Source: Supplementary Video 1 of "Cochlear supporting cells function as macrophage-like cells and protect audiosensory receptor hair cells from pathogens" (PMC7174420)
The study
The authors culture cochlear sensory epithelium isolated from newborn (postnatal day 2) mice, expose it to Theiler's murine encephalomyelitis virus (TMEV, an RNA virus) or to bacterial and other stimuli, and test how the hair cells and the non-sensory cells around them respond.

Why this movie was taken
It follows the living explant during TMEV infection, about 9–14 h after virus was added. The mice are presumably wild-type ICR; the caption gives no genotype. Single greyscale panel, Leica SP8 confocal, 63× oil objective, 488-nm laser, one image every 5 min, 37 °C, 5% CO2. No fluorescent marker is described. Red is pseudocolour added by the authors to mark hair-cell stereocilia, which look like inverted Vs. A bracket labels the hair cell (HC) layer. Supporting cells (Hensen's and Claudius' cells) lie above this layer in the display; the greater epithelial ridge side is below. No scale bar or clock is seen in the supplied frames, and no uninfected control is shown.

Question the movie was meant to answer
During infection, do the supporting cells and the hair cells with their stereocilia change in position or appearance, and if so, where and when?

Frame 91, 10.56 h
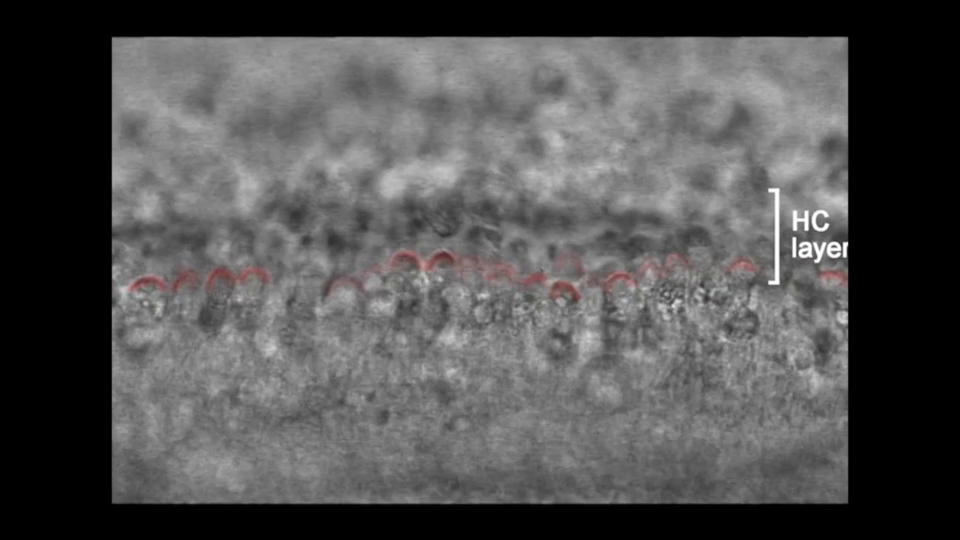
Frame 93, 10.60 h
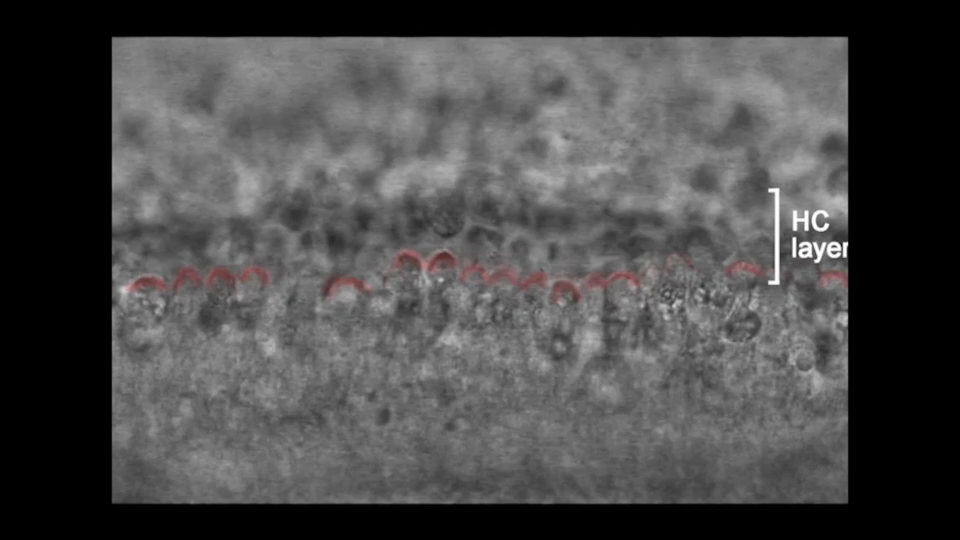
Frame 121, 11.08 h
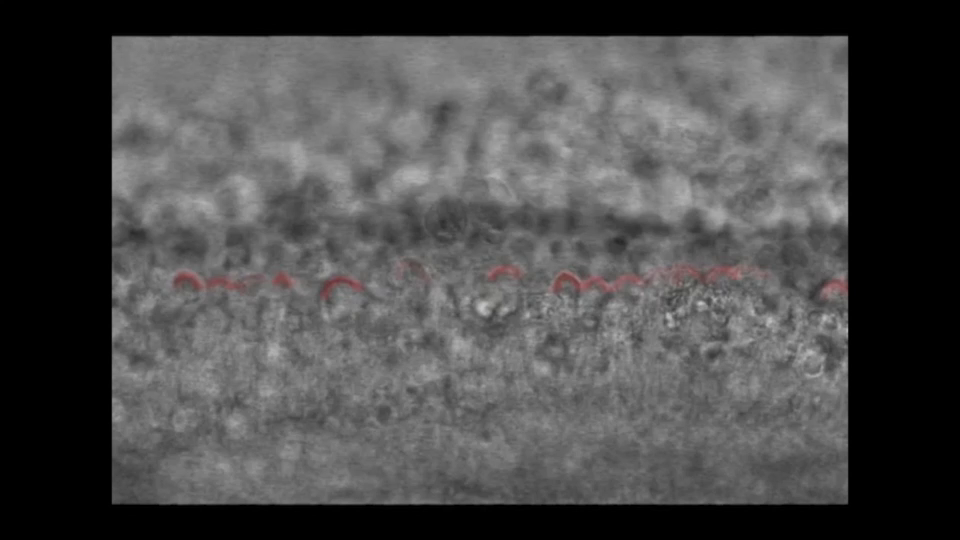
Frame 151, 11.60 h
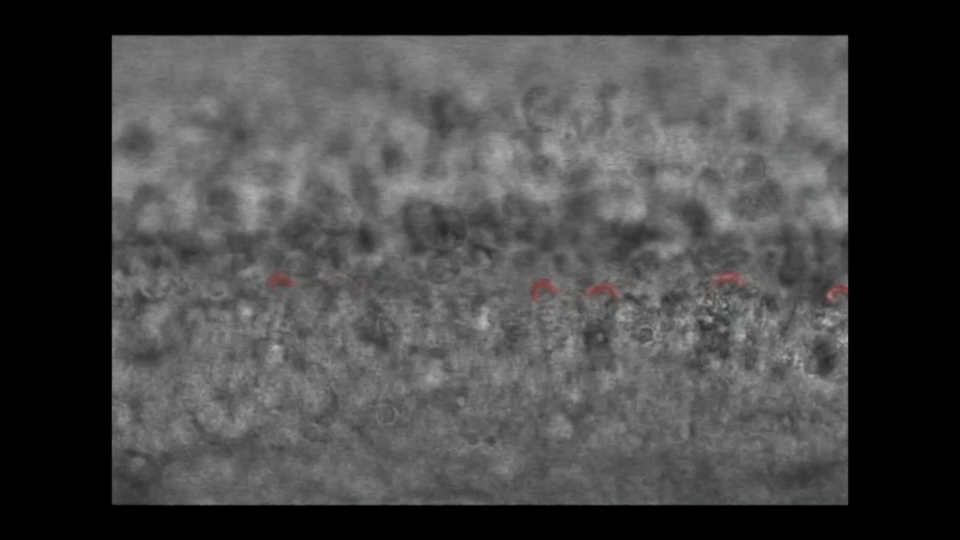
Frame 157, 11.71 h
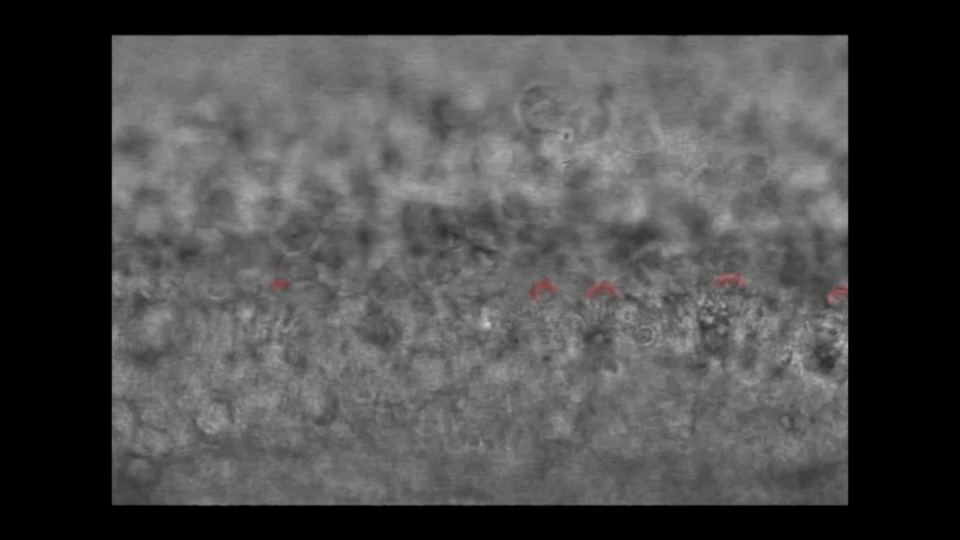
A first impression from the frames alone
One supporting-cell-region body can be followed moving toward the hair cells for about 2 h. Seen: a ring-like body, faint near 10.4 h and sharp from 11.7 h, can be re-identified at almost the same place along the row in successive images. By eye it shifts medially by roughly one bundle spacing or slightly more by 12.42 h. From 11.7 h its neighbouring granule moves with it. Between about 11.57 and 12.28 h the farther surviving bundle shifts the same way by clearly less, so the body closes on the bundles. My notes judged it over short intervals, where the motion is too small to notice. Inference: this is the best candidate here for real supporting-cell displacement, perhaps a loosened supporting cell or a resident macrophage carried or crawling inward. A similar body reappears still closer after a focus gap near 12.5 h, but its identity across the gap is not secure.

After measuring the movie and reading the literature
Round cell moves inward, mostly with its tissue
In one virus-infected piece of newborn mouse inner ear, one round cell-like body moves about one hair-bundle spacing toward the hair cells in two hours; roughly 60-80% of that distance is shared by the tissue around it, and whether the rest is its own movement cannot be told from this movie.

One round body in one infected explant was followed. It lies lateral to the hair cells, a blurred dark disc at 10.4 h and a sharp granular ring by 12.1 h. It shifts medially by 23-36 px depending on template, median 32 px in the widest test (27 of 36 tracks accepted), about one bundle spacing. Known injected motion was recovered to within 0.7 px. The displacement is real in the image.

The tests that would decide its cause, z-stacks, markers and a mock movie, cannot be run. The test that could be run, comparison with neighbours, cut both ways. Sixty accepted patches of 120 moved a median of 18.8 px the same way, and the 16 nearest lateral ones 25.2 px. So about 60-80% of the motion is shared. But only 2 of 60 moved as far as the body, and 8 of 60 came within 5 px; the counts in the two halves were 3 of 100 and 4 of 90. An earlier grid gave the same warning: the body exceeded all 19 lateral patches. My first reading, that it simply rides with its sheet, was therefore too strong. An excess of 7-13 px remains, up to 18.5 px if a linear trend is extrapolated.

That excess is not yet migration. The body changes focus and appearance throughout, and template choice alone shifts the estimate by a similar amount. It does not gain on the surviving bundle in its own column between 11.5 and 12.2 h (+11 px against +8 to +12), though it does gain on the farther one (+5.8 px). Ridge-side tissue also drifts 6-16 px. The field nearly stops after about 12.5 h, and in Video 2, apparently the same field, lateral and hair-cell zones later travel upward as a block. The ring after the focus gap is about 20 px lower while the field moved 0-1 px, so its identity is unsafe.

Identity is inferred: rounded supporting cells are abundant at 9-12 h in fixed infected tissue (Figs 2, 3), absent in uninfected panels, and not seen leaving their layer in Irf5 knockouts at 9 h (Fig. 6). That supports detachment in general, not the path of this cell.

The source legend already claims downward supporting-cell migration in this movie. In the passages read I found no tracking or drift correction. Hensen-cell sliding occurs in uninfected younger explants (PMC7550578). What remains is a caution: subtract tissue motion before calling this body a migrating cell.

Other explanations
1) The cell itself moves relative to its tissue (active migration, or a loosened cell rolling or floating), about 30%. For: excess of 7-13 px; detached round SCs at 9-12 h in fixed tissue. Against: no gain on the bundle in its column (f145-185); most of the motion shared; measured excess is comparable to the spread between templates.
2) Resident macrophage, about 3%. For: granular contents. Against: no protrusions seen and no marker; the paper cites few macrophages in sensory epithelium.
3) Refocusing or tilt alone accounts for the whole shift, about 7%. For: dark disc turns into sharp ring. Against: bundles and many separate patches also shift gradually. As a source of the excess it is part of the best explanation.
4) Hensen-cell sheet sliding, known without infection, is one possible driver of the shared part. It was not tested here.

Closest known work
Nearest is PMC7174420 (source, opened by passage, figures viewed): same movie and same claimed direction. What is left as new is only the measurement that much of this body's motion is shared by the surrounding tissue. PMC8629241 (opened by passage): same group, TMEV, repeats SC/GERC migration and SC loss; no live tracking in passages returned. PMC7550578 (opened by passage): live uninfected mouse explants, E15.5-P0, Hensen cells slide relative to OHCs and are proposed to shear and compress HCs; same lateral movement idea, but mainly along the row, with a membrane marker and without virus. PMC12237686 (not opened, search result only): organ of Corti macrophages after ototoxic damage.

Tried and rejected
Rejected: that the body moves no more than its neighbours (my first reading; 2 of 60 match it). Rejected: that its full shift is its own (neighbour medians are 19-25 of 32 px). Rejected as secure: continuous travel through the 12.5 h focus gap, and the granule as a marker before f167. Not supported as a cause: spliced or repeated frames (blended steps at roughly 5-min spacing; gradual kymographs). A check failed on a frame index and a check gave no output; both were redone.

